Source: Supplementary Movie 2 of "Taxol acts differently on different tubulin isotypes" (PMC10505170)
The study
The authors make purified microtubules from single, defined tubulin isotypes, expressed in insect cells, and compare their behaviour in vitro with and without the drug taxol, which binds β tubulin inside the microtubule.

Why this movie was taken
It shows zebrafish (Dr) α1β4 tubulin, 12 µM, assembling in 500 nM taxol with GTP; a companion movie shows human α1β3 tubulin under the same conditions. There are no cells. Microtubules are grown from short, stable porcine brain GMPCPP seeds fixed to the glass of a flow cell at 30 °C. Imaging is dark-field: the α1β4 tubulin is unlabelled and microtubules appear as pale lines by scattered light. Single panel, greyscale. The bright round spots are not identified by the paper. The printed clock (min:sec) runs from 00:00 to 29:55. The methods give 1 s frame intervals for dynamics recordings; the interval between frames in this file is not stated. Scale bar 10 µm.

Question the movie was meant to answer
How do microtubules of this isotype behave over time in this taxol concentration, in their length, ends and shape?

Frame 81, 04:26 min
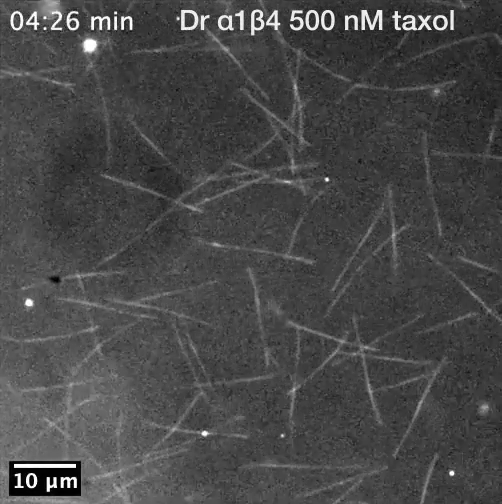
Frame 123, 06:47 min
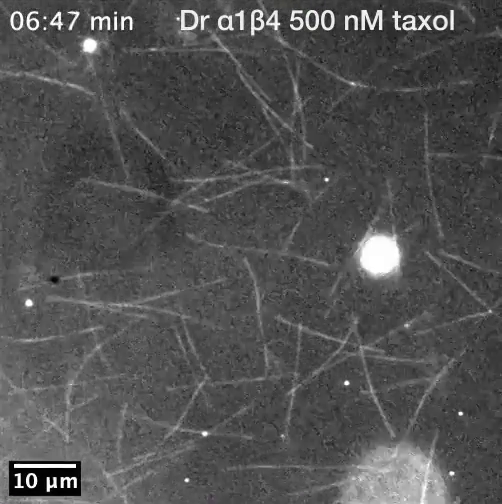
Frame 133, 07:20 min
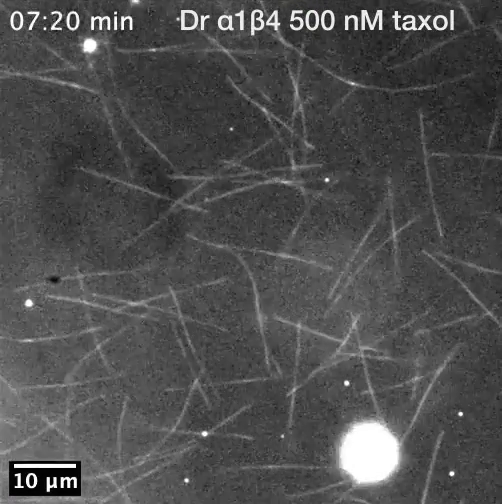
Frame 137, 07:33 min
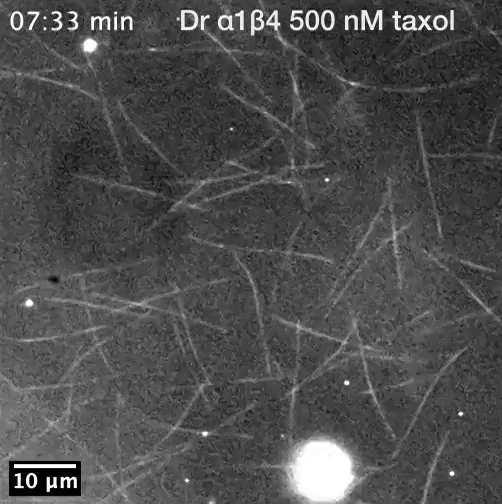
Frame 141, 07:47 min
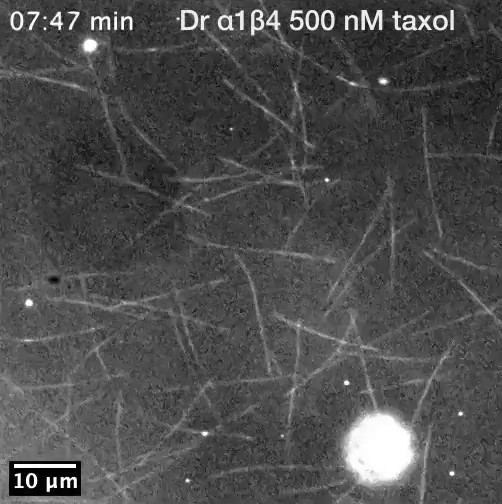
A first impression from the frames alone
Kinks stay at one place and to one side while the tubes grow and flex around them. Seen: initially near-straight α1β4 microtubules acquire local turns of about 10–15°, which do not change side although the tips swing within seconds. Established: a homogeneous tube of millimetre persistence length fluctuates about straight and gives only small, sign-changing bends. My earlier comparison found straight human α1β3 tubes in the same taxol and straighter α1β4 tubes after washout, so isotype and drug together seem to matter. Inference: taxol binding to this isotype may create local lattice asymmetry, such as an expanded patch on one side. Contacts with the glass remain the rival.

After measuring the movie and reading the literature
Standing kinks in taxol: known, but less clear-cut
In a moderate dose of taxol, two of the three microtubules pointed out hold a bend in one place and direction for about 15 minutes or more while their ends wave, as the source paper already says, but similar bends also occur in one tube of the control isotype and one survives removal of the drug.

What could not be tested comes first. There is no drug-free α1β4 movie of free tubes, and no image of taxol or lattice spacing at a kink, so the cause is open.

The first reader named three α1β4 microtubules with standing bends in 500 nM taxol. Two of the three have one. The tube below centre holds 15.7° with the same sign in 130 of 130 readings over about 15 minutes; the lower-right tube holds 12.2° in 142 of 143 over about 18 minutes. In both the outer arm swings more than the base, so thermal bending of a straight rod is not enough. The third is a smooth arc with no fixed site. Both sharp kinks lie in lattice grown after the movie began, beyond the first-frame tip. One did not last: it reads 4.6° after frame 380 with taxol still present, though its outer arm is blurred.

This is the authors' own finding. Fig. 3b marks such kinks in this movie, the text hypothesises local taxol-driven expansion, and the review file says their position stays fixed as the tube grows.

The controls support it only in part. Typical bending is greater in α1β4 (6.1°) than in α1β3 (4.1°) and falls after washout (5.8° to 3.8°), but the fraction of strong bends does not fall (25% v 23%). In an unselected survey, tubes with a standing turn of at least 8° number 2 of 22 here, 1 of 25 in α1β3, 3 of 15 before washout and 2 of 17 after; no comparison is significant. The survey is small and loses crossed tubes, so it cannot disprove the contrast. The exceptions are visible: one α1β4 tube keeps a turn of about 21° at the same site through washout, another is bent afterwards, and one α1β3 tube has a standing 10.5° bend. A reviewer had objected to apparently kinked α1β3 tubes.

Surface contact remains possible. The tube near kink 1 is mobile, but motion at kink 2 is little above that of its anchored base on the distal side, and the washout flow bends tubes strongly. Defects made at growing ends are another candidate: drug hotspots at such defects are known (PMC8713758), and bulk lattice expansion by taxanes is known (PMC10049219).

I give 0.6 to drug- and isotype-dependent curvature for most bends, and 0.35 to local one-sided expansion as its cause. New here are only the angles and the exceptions, from one movie per condition. The finding itself is in the source paper.

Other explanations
1. Contacts with glass or neighbours. For: many crossings; tube 1 loses its turn abruptly; washout flow bends tubes hard and could break contacts; bends also in α1β3 and after washout. Against: PLL-PEG passivation; near kink 1 the tube moves 1.2 px, above its anchored end at 0.26 px. Kink 2 is equivocal: 1.56 px (y430) and 0.60 px (y415), against 0.47 px at its base; the distal side could be held. About 0.25.
2. Defects or protofilament-number changes made at the growing end, with no need for bound taxol. For: kinks lie in new lattice; one kink persists through washout; one α1β3 tube is bent; drug hotspots form at defects in PMC8713758. Against: typical bending falls after washout. As sole cause about 0.25; also possible as trigger for the best explanation.
3. Seed junction. Against for the two named kinks, which lie beyond the frame-1 tip; seeds cannot be seen. About 0.03.
4. Thermal bending alone. Rejected for tubes 1 and 2 (130/130, 142/143), not for the survey as a whole.
5. Tracing artefact. Straight references read 2-3°, so unlikely for tubes 1 and 2; it limits tube 3.
The probabilities overlap because causes may combine.

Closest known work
PMC10505170 (opened, source): same movie, phenomenon, fixed position and proposed mechanism; no turn angles, no count of kinks. PMC8713758 (opened): taxane-site drugs with mismatched protofilament number give lattice defects and drug hotspots behind growing ends; returned passages describe no bends and no single isotypes. PMC10049219 (opened): paclitaxel, docetaxel and baccatin III expand the lattice, also on preformed microtubules; bulk diffraction, no local kinks in returned passages. PMC11471893 (abstract only): taxol expands lattices in cells. Seven searches gave no other paper on taxol kinks in single-isotype microtubules. Left as new: angles, and the three exceptions to the paper's clean contrast.

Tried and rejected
Straight-guide tracing jumped to neighbouring tubes and gave false turns up to 55°, discarded. The 24° for tube 1 in a check is larger than the row-wise 15.7°; the guide was drawn towards the swinging tip, so the lower value is used. The raw segment table included caption areas and was re-filtered. My earlier claim that the tube near both kinks moves far more than stuck particles is withdrawn for kink 2: its anchored base is the fairer noise floor. My earlier reading that washout removes the bends was narrowed after the unselected survey. Drug-free α1β4 control: no such movie of free tubes is supplied.

